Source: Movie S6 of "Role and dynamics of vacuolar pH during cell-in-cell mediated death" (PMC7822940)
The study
The authors film cultured human epithelial cells in which one cell is enclosed in a vacuole of another (a cell-in-cell structure). They use keima, a fluorescent protein pH sensor, to follow the pH of the vacuole and the fate of the inner cell.

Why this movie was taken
It is one of a set following the autophagy protein LC3 together with pH. The cells are MCF10A (non-transformed breast epithelium) stably expressing keima and EGFP-LC3; no drug treatment is mentioned. Keima is green when excited at 440 nm (neutral) and red at 550 nm (acidic), with yellow to orange in between. GFP-LC3 is shown in purple. The four panels appear to be, left to right: merged keima, GFP-LC3, keima plus GFP-LC3, and DIC; they carry no channel labels. Epi-fluorescence, 20x objective. The printed clock runs from 0 to 979 min over 50 frames, about 20 min apart. No scale bar is visible, and no label marks the cell-in-cell structure.

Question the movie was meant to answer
Does LC3 gather on the vacuole around an inner cell, when and for how long, and what happens to the keima colour and to the inner cell over the recording?

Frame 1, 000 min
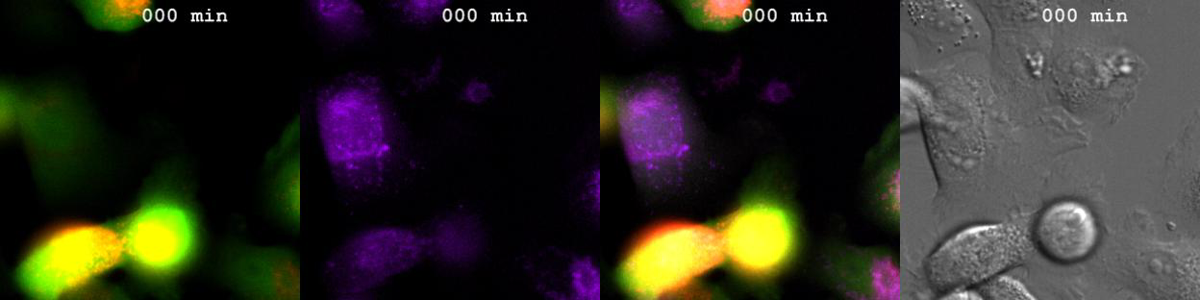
MCF10A epithelial cells can enclose a living neighbour by entosis, in which one cell pushes into another and ends up in a single-membrane vacuole. From earlier work, the host often lipidates LC3 directly onto that vacuole membrane, without building an autophagosome; lysosomes then fuse, and the vacuole acidifies and digests the inner cell. Some inner cells instead survive, escape or die by apoptosis. Here keima reports the pH around its own protein, since it resists lysosomal proteases, while EGFP-LC3 should mark the vacuole as a transient ring, so the movie can order LC3 arrival, acidification and death.

At the start, the likeliest inner cell is the smooth, refractile sphere joined to an elongated, granular cell, its probable host, although no enclosing vacuole can be resolved and a merely rounded, attached cell would look similar. The sphere's outline is intact and its keima gives strong neutral and acidic-excitation signals, with neutral signal prevailing along one edge; at this brightness, saturation and overlap prevent a firm pH reading. LC3 is faint and diffuse in the sphere, with no rim around it, so recruitment is not evident yet. A nearby flat cell with little keima carries LC3 puncta, probably ordinary autophagosomes, showing that the reporter can form structures and that expression varies between cells.

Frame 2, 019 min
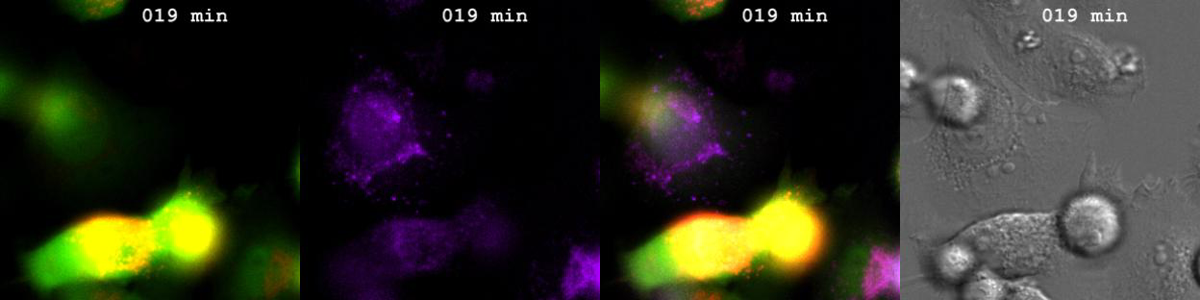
The putative inner cell is still alive or at least intact, with no sign that LC3 has reached a vacuole around it. The sphere keeps a smooth, unbroken outline, its LC3 stays faint and diffuse, and its keima remains strong at both excitations. The edge where neutral signal prevailed earlier now leans acidic, so that fringe probably reflects movement or misalignment between exposures rather than pH.

The thin cytoplasm beside the sphere has drawn from a broad fan into pointed extensions, with acidic keima puncta, probably lysosomes, at their base. This looks like a lamella being remodelled or partly retracted. It could belong to a host wrapped around the sphere, or to the sphere itself as an attached cell, so enclosure remains unproven.

The LC3-rich flat cell has changed shape, its puncta now scattered toward its margins, while a rounded cell has appeared over it, perhaps another candidate for engulfment.

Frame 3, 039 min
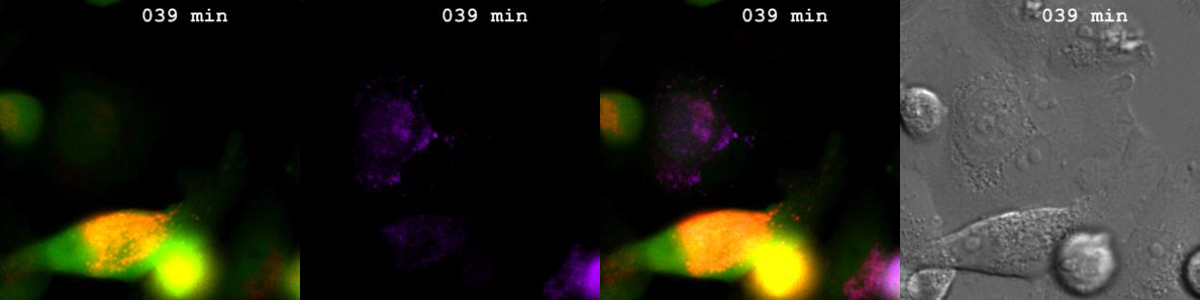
The sphere is behaving like a cell attached to the elongated one, not one settled inside it: it has slid intact from the tip to the flank of its neighbour. The thin cytoplasm with acidic keima puncta did not follow it. It still spreads from near the elongated cell's tip, so it probably belongs to that cell or to an underlying flat one. Entosis could still be starting, but no LC3 rim surrounds the sphere and its keima remains bright at both excitations.

The elongated cell's granular body looks shifted toward acidic excitation, ending sharply at a neutral zone at its far end. This could be an acidic compartment, perhaps a vacuole holding an earlier-engulfed cell, or densely packed lysosomes. The pattern may be real, but the shift is not yet evidence of a pH change: the whole field is dimmer here, and neutral signal falls more than acidic-excitation signal (to about 70% and 80% of the adjacent time points). LC3 in this cell stays faint, without a ring.

The rounded cell over the LC3-rich cell has moved off, so it was probably only lying on top.

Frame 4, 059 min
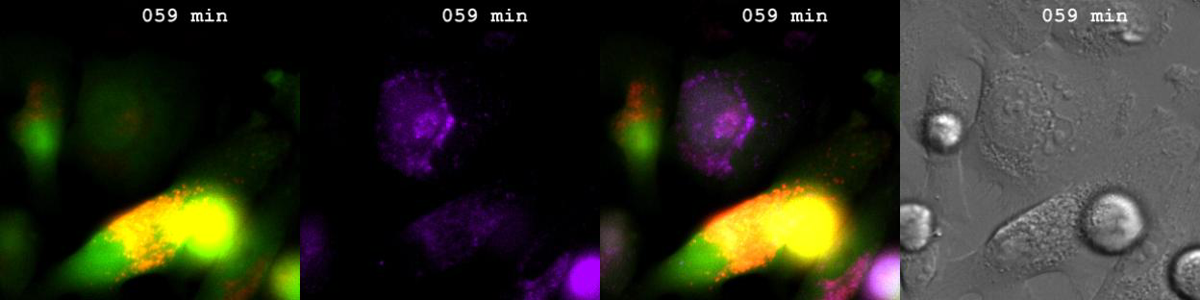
The sphere is now in broad contact with the tip of the elongated cell, which may be starting to cup it or may simply lie beneath it. It has moved from the flank back to the tip, still smooth and intact, and the neighbour's acidic keima puncta now run along one side of it. Contact like this precedes entosis, but no LC3 rim marks an enclosing vacuole, and the sphere's keima remains too bright at both excitations to read pH.

The elongated cell keeps an acidic-leaning zone beside a neutral end, although the lean is weaker now that the field is bright again. Its edge breaks into separate puncta. This favours packed lysosomes holding keima delivered by autophagy over the single large vacuole I raised earlier. The neutral far end is then probably cytoplasm with few lysosomes. LC3 here is slightly clearer but still diffuse to finely granular.

The LC3-rich flat cell holds a broad, smooth disc, brighter in neutral keima than the cytoplasm around it. A cluster positive for both LC3 and acidic-excitation keima lies over the disc, while more LC3 gathers in a band along one margin. The disc could be a large nucleus with autophagic organelles lying over it, or a flattened enclosed cell. The band does not close around it, so clustered autophagosomes or a membrane fold remain likelier than vacuole recruitment.

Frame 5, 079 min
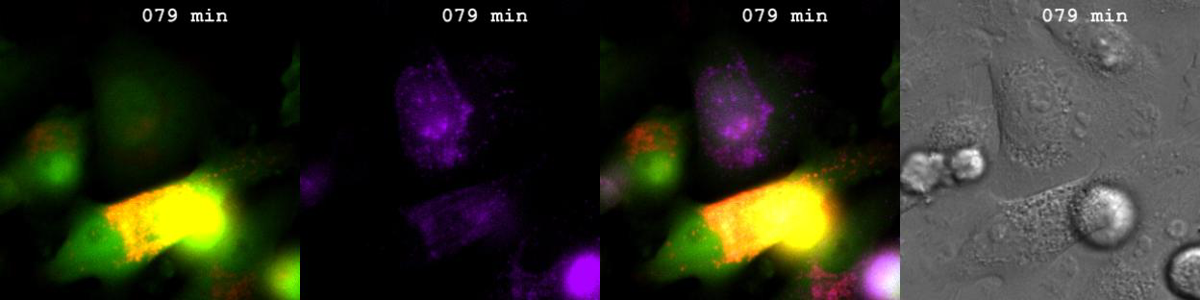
The elongated cell is spreading and shifting its weight, while the sphere beside it has neither entered nor died. Its tapered far end has broadened into a flat fan, probably a lamella, and a few acidic keima puncta now lie scattered within it. That supports mobile lysosomes over a single acidic vacuole. The packed acidic zone still stops at a sharp, now straighter border, and LC3 follows that zone but hardly enters the neutral fan. My reading of one cell with lysosome-poor cytoplasm is therefore less secure: the fan could be an overlapping neighbour with little EGFP-LC3.

The sphere overlaps the elongated cell's end slightly more, but stays round, refractile and without an LC3 rim, so enclosure remains unproven.

In the LC3-rich flat cell, the marginal band has largely dispersed and LC3 is brightest over the disc, where it still coincides with acidic-excitation keima. Loss of the band within 20 min suits mobile autophagosomes or a relaxing membrane fold. The central cluster is probably autophagosomes gathered near lysosomes, but whether they belong to this cell or to a second cell inside it cannot yet be told.

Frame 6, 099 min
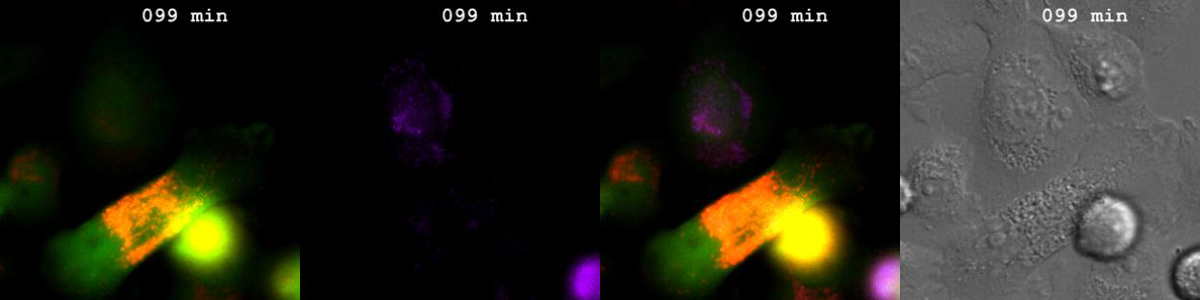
The elongated cell is spreading past the sphere instead of swallowing it. Its cytoplasm now reaches well beyond their contact as a thin lamella with a ruffle-like far edge, and the sphere has moved from overlapping its body to resting against its flank. The sphere remains round and refractile with no LC3 rim, so the growing overlap I noted at 79 min was probably not entosis under way. Its keima is still too bright to read pH.

Less overlap with the sphere leaves the packed acidic zone easier to read: it is riddled with small neutral gaps, and on the lamella side it frays into puncta, some in short files. That strengthens the case for many keima-loaded lysosomes, probably moving along microtubules, over one acidic vacuole. The opposite border stays sharp, so the neutral fan there could still be a neighbour.

LC3 has dimmed in both this cell and the LC3-rich cell, where some marginal signal remains. Keima drops across the whole field at the same moment while lysosomes stay sharp, so this is a shared loss of signal and does not show LC3 turnover.

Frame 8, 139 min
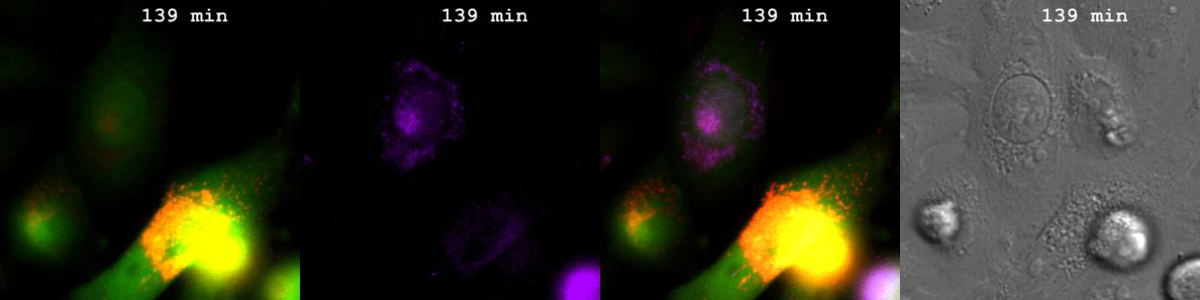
The elongated cell is migrating toward its lamella, and its body has swung back against the sphere. The granular body has shortened and its keima-loaded lysosomes now curve around the sphere's near side, while files of acidic puncta fan into the enlarged lamella, probably along microtubules. The neutral end trails behind with a continuous outline, so it more likely belongs to this cell than to a neighbour. A faint LC3 streak lies along the contact, but it is no closed ring, and earlier overlap of this kind reversed. The sphere remains intact.

The LC3-rich cell now looks like a possible host. Its disc has gained a sharp, refractile outline, which suits a rounded, enclosed cell as well as a very large nucleus. A dense LC3 cluster with weak acidic keima lies inside that outline, as an inner cell's own autophagosomes and lysosomes would. Other LC3 puncta form a broken band just outside the disc. They fall among the host's granules and leave gaps, so host autophagosomes pushed aside fit better than LC3 on a vacuole membrane, but recruitment cannot be excluded. LC3 is bright again in both cells, so the drop at 99 min was transient.

A refractile rounded cell with compact, mostly neutral keima has settled on another granular cell, without an LC3 rim.

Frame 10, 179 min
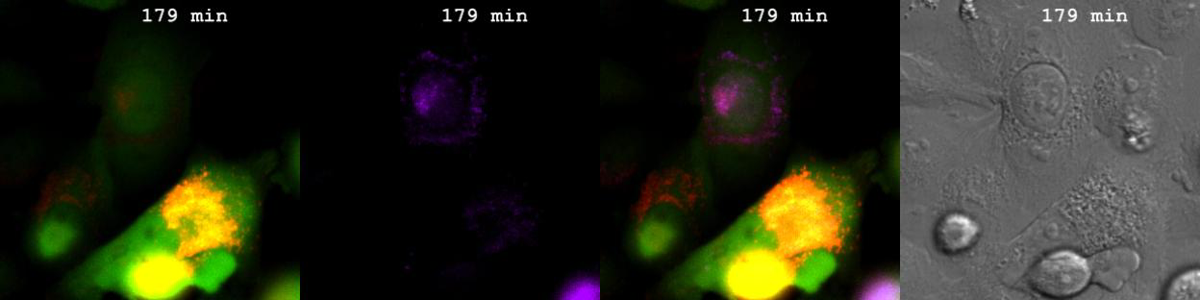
The sphere is alive enough to bleb strongly, and it is still outside any resolved vacuole. It has slid from the elongated cell's lysosome-rich body toward the trailing neutral cytoplasm, flattened into an oval and pushed out a large, smooth lobe toward the lysosome-rich body. An earlier, smaller lobe pointed the other way, so the protrusion has switched sides within about 20 min. This suits actomyosin pressure driving cytoplasm out where the cortex is weak. In other work such blebbing accompanies entotic invasion, but early apoptosis or detached migration could look the same. The lobe's keima is neutral, giving the first usable pH reading here: cytosol free of acidic organelles.

The elongated cell has shortened its lamella into a broader front, with its lysosomes packed around a less dense centre, probably the nucleus. LC3 is granular there, and the contact streak I noted at 139 min has gone.

In the LC3-rich cell, the smooth disc keeps its sharp outline and its eccentric cluster of LC3 and acidic keima, while the broken band of LC3 puncta still lies a little outside it among host granules. The band tracks the disc without closing or tightening onto it, so a vacuole-bound rim remains unproven. The band was fainter at 159 min, when the whole field lost signal.

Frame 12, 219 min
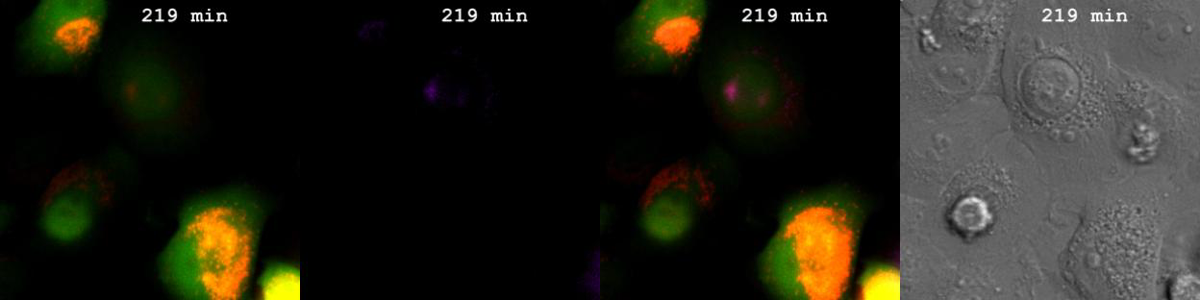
The blebbing sphere was never secured inside the elongated cell: it has left within about 20 min, exposing an intact neighbour with no vacuole behind. A very bright keima cell now at that neighbour's far side may be the same one. It carries almost no LC3, so it is not the LC3-rich rounded cell that occupied that place until 199 min. The elongated cell has shortened, and a small dark spot persists in its neutral zone for part of the interval. If this is a nucleolus, the nucleus lies there, not in the less dense centre of the lysosome pack as I proposed at 179 min.

The LC3-rich cell is now the stronger cell-in-cell candidate. Its large disc is round and shows a double contour with a crescent gap, surrounded by host granules, which suits an enclosed cell in a vacuole. The disc's keima stays mostly neutral, so it shows no bulk acidification, and a second small acidic-excitation spot appears opposite the first cluster. LC3 falls to compact spots on the disc without forming a ring. Much of this drop is shared by the whole field, although LC3 in this cell was already declining while its keima held steady, as bleaching or turnover of EGFP-LC3 would produce.

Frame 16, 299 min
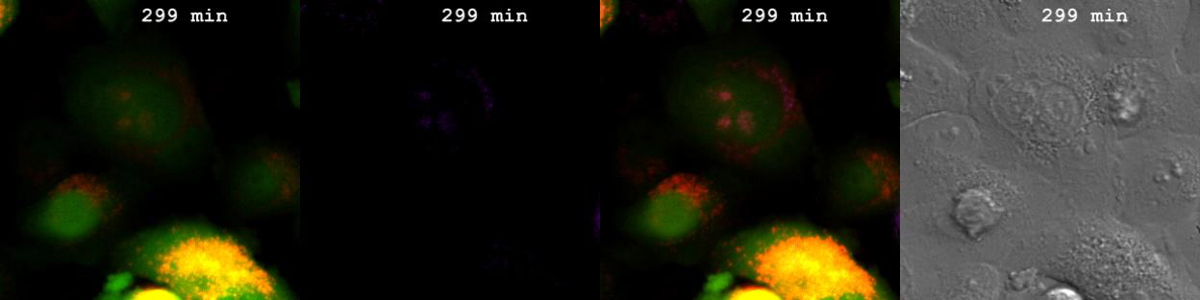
The LC3-rich cell now appears to hold two bodies, where one disc stood before. The disc broadens around 259 min, a line appears across it, and by 299 min two round outlines press together, each with acidic-excitation spots inside. Two cells sharing a vacuole would look like this, and so would two nuclei. The inner cell may have divided, or a second cell may have turned into view; I see no chromosomes or cleavage furrow. In MCF10A cultures about 0.8% of inner cells divide inside the host (PMC9102690), so division is possible but uncommon. LC3 recovers around 239 min as a dense patch on the disc and granules at one side, then fades to compact spots over the acidic keima. Keima declines much less, so EGFP-LC3 is being lost or bleached, and no rim forms.

The very bright cell met the elongated cell's flank and now lies at its other side, probably by crawling around or under it. Neutral blebs persist and no vacuole appears, so it is still alive and mobile.

The rounded cell on the other granular cell has become ragged and less refractile. The broad neutral disc there follows this rounded cell, so it is that cell's own cytosol, still neutral, with the lower cell's lysosomes cupped along one side. It may be spreading on its neighbour or beginning to enter it.

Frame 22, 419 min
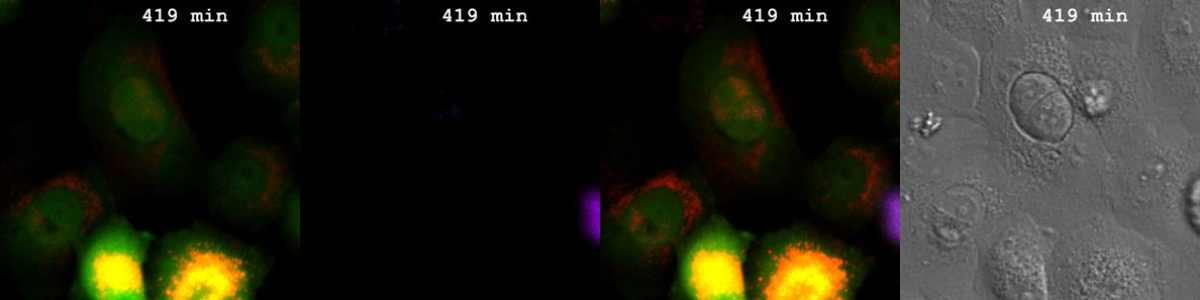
The LC3-rich cell is now a likely host for two cells, because a sharply bounded oval has formed in its centre with a clear partition across it. From about 379 min, the two round outlines are pressed into one smooth contour, framed by host granules. Two cells sharing a vacuole fit this better than two nuclei, because each side has its own acidic-excitation spots, as cells with their own lysosomes would. Nuclei overlaid by host lysosomes are not excluded. Keima inside stays mostly neutral and LC3 forms no rim, so neither LC3 recruitment nor bulk acidification is evident. An LC3-bright rounded cell entering the field shows that the reporter channel still works, but EGFP-LC3 in this host is now near the limit of detection.

The very bright, blebbing cell has attached and spread beside the elongated cell, with lysosome-poor neutral cytoplasm at its front, which argues against both apoptosis and entosis for it.

The ragged rounded cell has probably sunk into the granular cell beneath it. Between 319 and 379 min it loses its refractile edge and lies within a smooth curved contour. By 419 min the host's lysosomes bend around its neutral body, which contains a nucleolus-bearing disc. A granular clump at one side matches a keima-poor pocket edged by acidic puncta, perhaps a vacuole or debris. The body stays neutral, so it is probably being enclosed alive.

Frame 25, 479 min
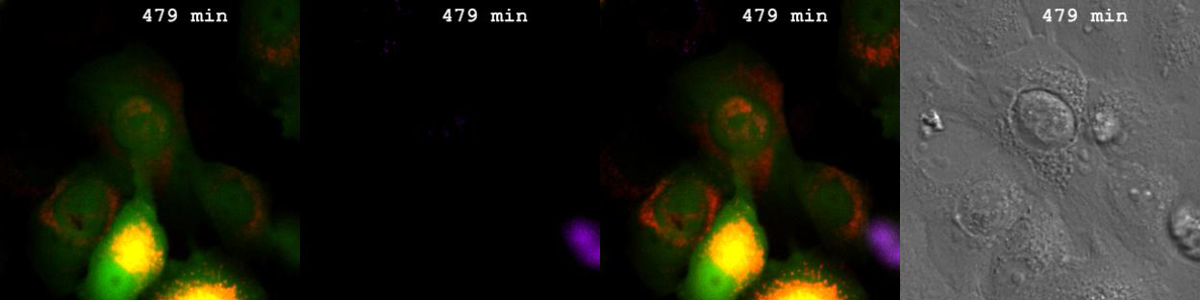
The LC3-rich cell now looks more like a host enclosing living cells. By 459 min a crescent nearly empty of keima separates the oval's contents from its wall on one side, as a fluid-filled vacuole lumen would. The partition between the two inner bodies stays clear through 459 min, then fades by 479 min and the interior becomes coarser, which suits inner cells turning or overlapping better than two stable nuclei. Inside, acidic-excitation keima gathers into a curved band around a neutral spot, probably an inner cell's own lysosomes beside its nucleus. Most of the oval stays neutral, so neither bulk acidification nor death is evident. LC3 vanishes and then returns as a few faint specks, with no rim, so recruitment remains undetected.

In the neighbouring host, the newly enclosed body is now flanked on both sides by host lysosomes. It keeps a neutral, nucleus-like disc and the keima-poor pocket, so it remains organised and shows no bulk acidification.

The very bright cell is migrating toward the LC3-rich host. Its neutral, nucleolus-bearing disc, probably the nucleus, lies behind the packed lysosomes, while the front tapers into a thin process reaching the host's margin. The contact could simply be overlap; no engulfment is visible.

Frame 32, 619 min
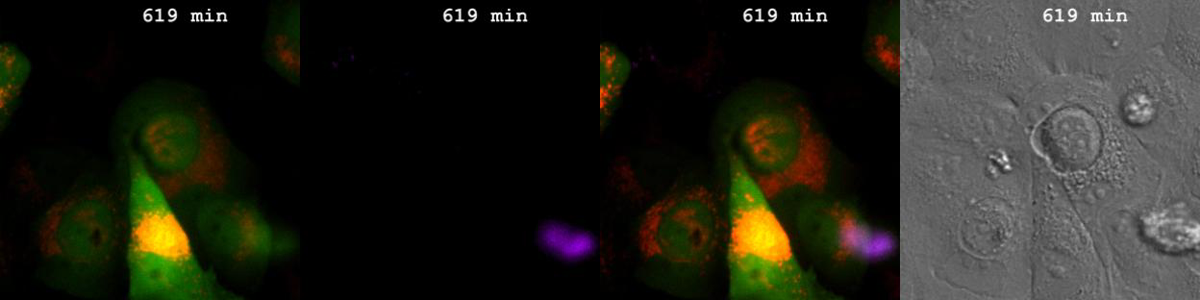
The host now shows the clearest cell-in-cell structure so far: its two apparent inner cells sit together in a fluid-filled space and still move there. The keima-poor lumen has widened from a thin crescent. It opens below the inner cells around 559 min, then as a bulge beside them by 619 min. The gap's scalloped edge from about 559 to 599 min could reflect blebbing of the inner cells or uneven swelling of the vacuole.

Their shared outline stays smooth and their keima mostly neutral. Acidic-excitation keima forms two separate clusters around 559 to 599 min, each beside its own neutral spot, and an arc between the inner cells is visible again at 599 min. Two cells with their own lysosomes explain this better than vacuole-wide acidification. By 619 min the clusters have become curved strands facing the lumen. The lumen holds too little keima to report its pH. No LC3 rim appears, while the host's acidic puncta crowd one side of the vacuole without visibly fusing with it.

In the neighbouring host, the enclosed body is round within a double contour and keeps its neutral disc and a few acidic strands, so it too is probably alive.

The very bright cell withdrew its process into a blunt front by 519 min, then extended a broad taper to the vacuole's edge. Its earlier contact was therefore exploratory, not engulfment. Its acidic jump at 599 min reverses and accompanies a loss of signal across the field, so it is not a pH change.

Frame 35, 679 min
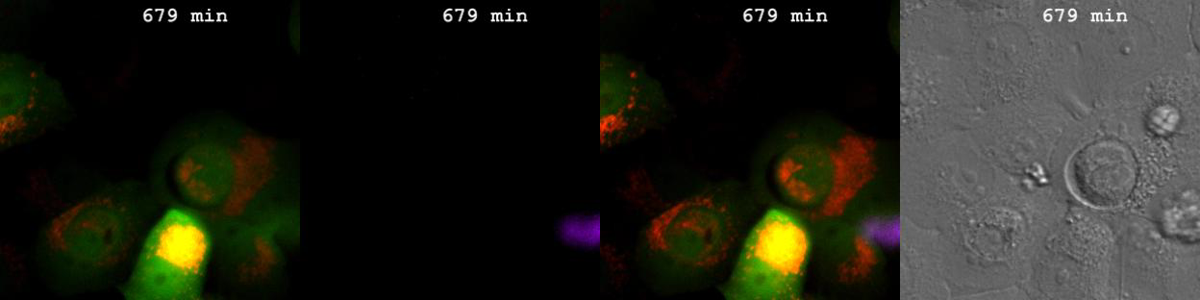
The two inner cells remain organised and probably alive, and their vacuole shows neither LC3 recruitment nor bulk acidification. The uneven lumen bulge has relaxed into a smooth crescent by 659 min, so the vacuole now has a rounder outline. Blebbing that subsided or an evening-out of vacuole pressure would both produce this. From 659 min the partition is clear again as an arc: a round inner cell with a nucleolus-bearing nucleus sits against a second, crescent-shaped one.

The acidic-excitation keima strands gather into a compact, notched cluster on the lumen side, beside a neutral disc. This separation suits lysosomes collecting beside nuclei in living cells; leakage of acid into dying ones should shift the whole body. The notch may be where the two cells' lysosomes meet. The host's acidic puncta withdraw from beneath the vacuole and pack against the side opposite the lumen, with no visible mixing across the boundary. The host carries the vacuole that way, away from a nearly stationary neighbour, whose own enclosed body stays round and mostly neutral.

The very bright cell has retracted its taper into a blunt front and condensed its lysosomes, again without engulfment. The only strong LC3 comes from the separate, rounded cell.

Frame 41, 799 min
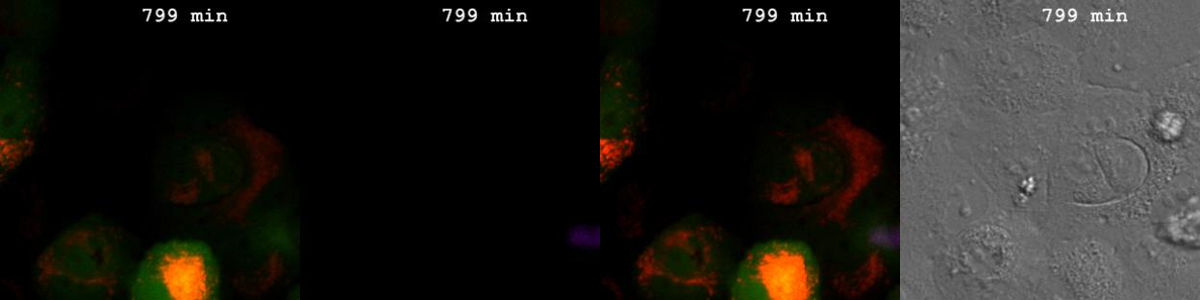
The inner cells are probably escaping alive, not being digested. The vacuole keeps its keima-poor lumen until 719 min, then loses most of it by 739 min, when small keima-free holes surround the pair. At 759 min some holes lie well out in the host cytoplasm, which favours the vacuole membrane pinching off fluid-filled vesicles. Leakage through an opening may also contribute. The gap partly reopens on one side by 779 min.

A sharp partition now shows two cells in the vacuole, one round and one crescent-shaped. The acidic-excitation keima splits into two clusters, one in the round cell and one at the partition beside the crescent cell, probably each cell's own lysosomes, while both cytosols stay neutral. By 799 min one cell's cluster lies beyond the former round outline, whose contour remains clear around the other cell on the side facing the host's lysosomes. One inner cell has therefore begun to flatten out of the vacuole while its partner remains round. Spreading inside a softened vacuole is still possible.

The host's lysosomes bend into an arc around the vacuole without visibly delivering acidity. No LC3 rim accompanies the collapse, although weak recruitment would go undetected.

The neighbouring host's enclosed body stays mostly neutral and keeps its nucleus-like disc, so it has outlasted this vacuole's collapse without acidifying.

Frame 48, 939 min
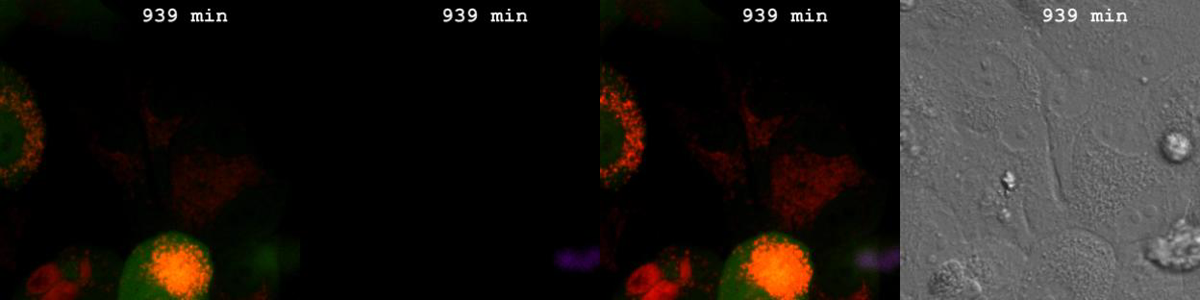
Two opposite fates now play out side by side. Two inner cells have escaped alive. At 819 min one has flattened, while the other is still rounded on the side facing the host. By 839 min two flat cells lie side by side next to their former host, separated from each other and from it by seams. Each has a neutral, nucleolus-bearing nucleus cupped by its own acidic keima puncta, and all three cells stay spread through 939 min. They kept their lysosomes and neutral cytosol, which favours release over the spreading inside a softened vacuole I left open at 799 min. In MCF10A cultures about 18% of inner cells are eventually released and look normal (PMC9102690).

The inner cell of the neighbour beside the very bright cell now dies. At 819 min it has shrunk into a round, refractile body within a keima-poor gap, mostly neutral with an acidic-excitation arc. By 839 min that outline has collapsed into coarse granules while neutral signal persists. By 859 min large compartments are strongly acidic, and they remain so. Collapse thus precedes bulk acidification by no more than about 20 min, as lysosomes probably fuse with the vacuole. No LC3 ring appears, but this host shows almost no detectable EGFP-LC3, so brief or weak recruitment could be missed.

